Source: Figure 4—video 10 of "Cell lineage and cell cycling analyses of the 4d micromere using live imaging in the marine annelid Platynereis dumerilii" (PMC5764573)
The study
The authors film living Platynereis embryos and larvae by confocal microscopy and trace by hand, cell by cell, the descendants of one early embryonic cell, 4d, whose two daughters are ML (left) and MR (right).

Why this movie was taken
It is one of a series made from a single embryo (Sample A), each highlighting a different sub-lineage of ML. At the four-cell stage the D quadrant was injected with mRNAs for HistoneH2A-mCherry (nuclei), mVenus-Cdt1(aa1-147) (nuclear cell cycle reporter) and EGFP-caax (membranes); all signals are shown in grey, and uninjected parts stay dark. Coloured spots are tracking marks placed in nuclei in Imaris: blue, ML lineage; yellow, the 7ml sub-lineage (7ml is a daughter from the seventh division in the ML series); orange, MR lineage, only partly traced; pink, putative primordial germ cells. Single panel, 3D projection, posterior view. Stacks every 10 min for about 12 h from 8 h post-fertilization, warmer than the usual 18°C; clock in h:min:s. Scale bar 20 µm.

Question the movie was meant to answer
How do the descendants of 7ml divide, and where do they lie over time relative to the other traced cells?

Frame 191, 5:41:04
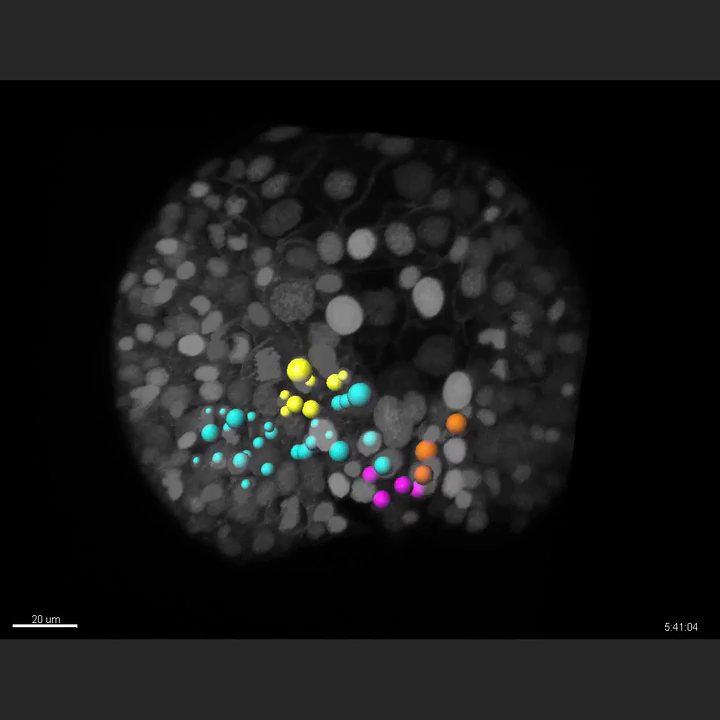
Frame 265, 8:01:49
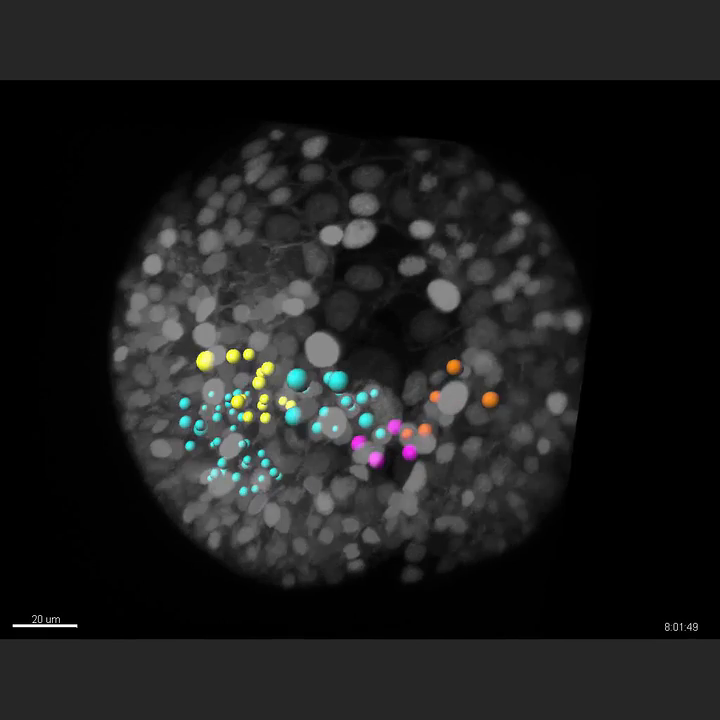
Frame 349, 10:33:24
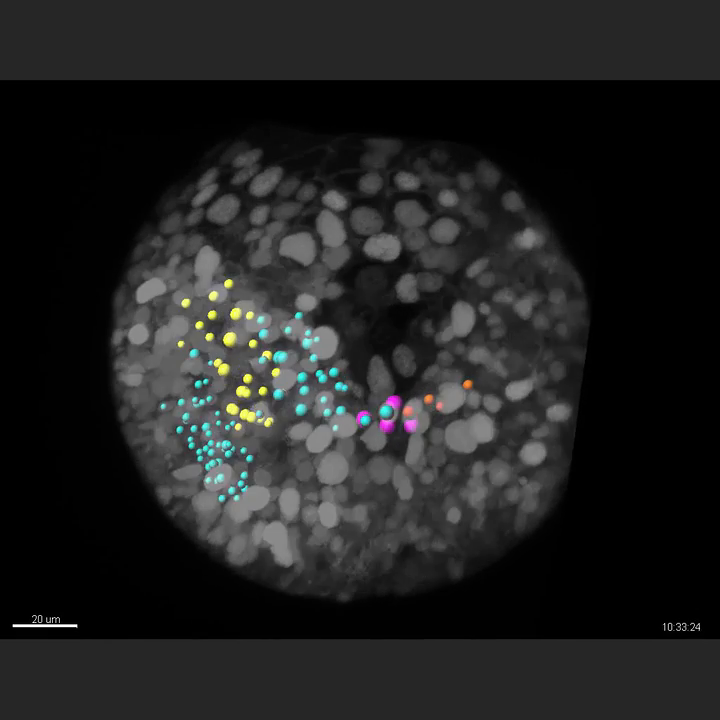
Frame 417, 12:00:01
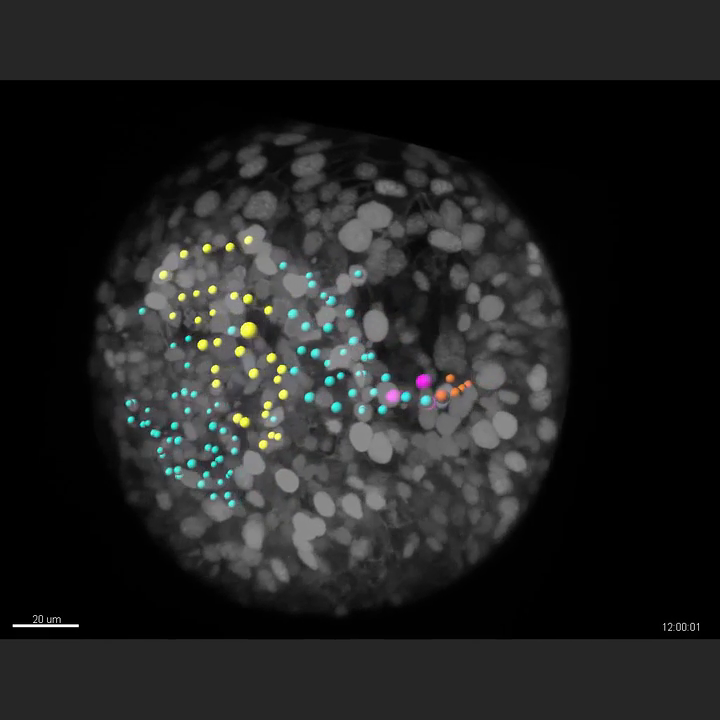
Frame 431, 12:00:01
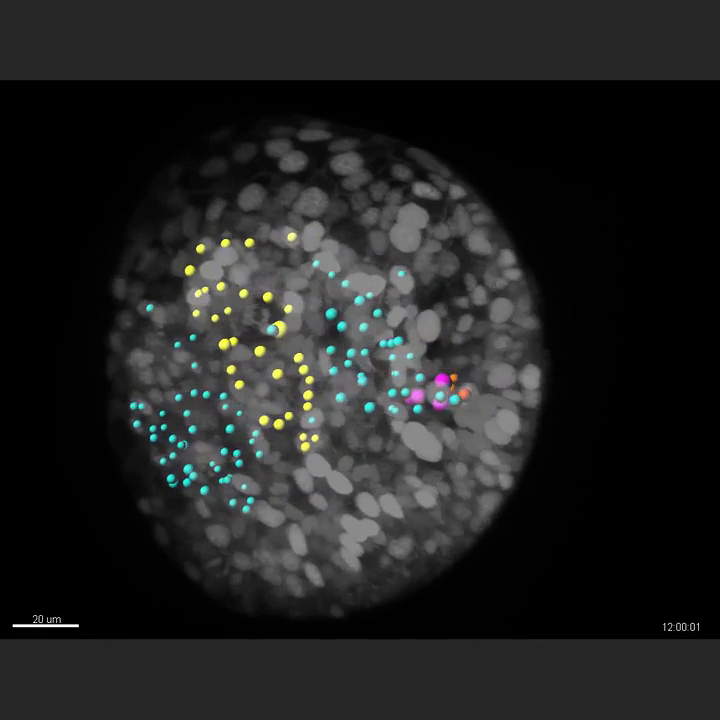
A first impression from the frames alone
One 7ml cell stays large, moves to the clone's outer edge, then ends up inside the strip. Seen: the largest-marked 7ml cell lies at the lateral edge by 8:02. It is replaced by two similarly large cells about 9:10, and from about 10:33 a single conspicuously large cell sits within the strip while small cells lie beyond it. Inference: it could be a late-dividing founder that feeds the clone, or an early-differentiating cell such as a pioneer muscle or protonephridial precursor. The two large cells seem not to stay equal, which suggests that one keeps dividing while the other stops.

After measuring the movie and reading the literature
Big 7ml marker follows a still-dividing cell
The one big yellow ball in this worm-embryo movie is a hand-placed marker whose cell appears to divide at least twice more, perhaps along a branch the authors already drew and measured; whether its nucleus is really larger than its neighbours' could not be tested.

In the worm Platynereis, the cell 7ml founds the mesoderm of the left second larval segment. One yellow marker in its clone is conspicuously large. The reader saw it at the lateral edge, then inside the strip, and suggested a late-dividing founder or an early-differentiating pioneer.

The deciding test, the volume of the nucleus, could not be made: markers are hand-sized, and matching to a movie without them failed. What follows concerns markers in one embryo.

The marker is the largest of the clone in 33 of 36 posterior time points and 22 of 22 lateral ones. No detected clone member is lateral to it in 12 of 12 sampled time points from 6.2 to 9.2 h; 21-48% are in 8 of 8 from 10.4 h. It is not replaced by two equal cells: a neighbour's marker is large for two time points only.

It is not a resting cell. By eye, in two views, it divides clearly twice (about 6.6 and 7.4 h) and probably once more (8.4 h), leaving smaller markers beside it. The falls in marker radius do not prove this, because they lie within step-to-step noise of 0.79 pixels or not far beyond it.

The paper offers a candidate identity. It colours one repeatedly dividing 7ml line, chosen as always the larger sister and measured with spots hand-fitted to the nucleus. Of nine divisions I read from that drawn line, three match the movie, four were not checked, and two late ones showed no clear event. I infer, at about even odds, that the big marker follows this line; after 8.3 h this is unestablished.

The size itself remains unexplained. Before 9.2 h, 6ml and 8ml have equally high largest-to-median ratios. Afterwards 7ml has a single standout in 12 of 16 time points, 6ml in 5 and 8ml in 1, although 8ml was also measured. Measurement alone therefore does not account for it, and a truly large cell is not excluded.

Founder-like feeding of the clone is partly supported by these divisions. Late division, early arrest, and muscle or nephridial identity are not supported; no fate marker is present. The cause of the inward shift is untested; clone growth, real movement or a tracking swap could all contribute.

Figure 4 supplement 1 prints the big marker at the clone's edge; Figure 4 supplement 2 shows the clone at 12 h without comment on it. The source is the only paper I opened; four searches showed no closer title. What is left as new is the marker's late prominence and position, in one embryo. Interest is low.

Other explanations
(1) A truly large, lasting stem-like 7ml cell. For: late standout in 12 of 16 time points, also largest in 22 of 22 lateral views; large 8ml spots earlier show the size is not peculiar to one annotation. Against: nucleus untested; not seen late in 6ml or 8ml. About 0.2; overlaps with the best explanation.
(2) Marker size only, left over from tracking or measurement. For: sizes are manual, noise 0.79 px per step. Against: 8ml was measured too but has no late standout. About 0.15.
(3) Tracking or identity swap about 10 h, making the inward shift. For: x to pPGC changes by about 8-11 um between 9.83 and 10.55 h, jitter between stacks, pPGC centroid from 2-5 detected spots. Against: height is continuous in both views. About 0.1.
(4) Late-dividing or early-arrested pioneer (muscle, nephridial). For: no division of the spot evident after about 10.6 h, not exhaustively traced. Against: 2 clear divisions at 6.6 and 7.4 h; no marker. About 0.04. The tree has a 7ml leaf undivided since about 5.3 h, but a spot that divides at 6.6 and 7.4 h cannot be that leaf.
(5) Pure projection artefact: largest in both views; about 0.01.

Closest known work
PMC5764573 (source; the only paper opened): same embryo and tracks, the repeatedly dividing 7ml line drawn and its reporter measured. Left over: the marker's edge-to-inside position and late prominence, in one embryo. By search-result opening only, not opened: PMC3348064 (Platynereis germ cells and growth-zone stem cells; 7ml not mentioned in the part seen), PMC3724503 (4d cleavages in Crepidula, a mollusc), PMC4008618 (twist and 4d in Platynereis). Four searches showed no closer title; leech clone papers named in source Fig. 8 were not reached.

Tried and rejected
Registering the pPGC-only movie to see the nucleus: failed. Colour movie opened for the reporter, but pauses, annotations and low resolution made matching unsafe; not used. Marker-size drops as evidence for division: rejected after measuring step noise of 0.79 px. 'Measured lines only have standouts': weakened by 6ml and 8ml. Two equal large cells at 9:10: rejected. Automatic counts undercount overlapping spots, so divisions rest on eye-matching of two views.

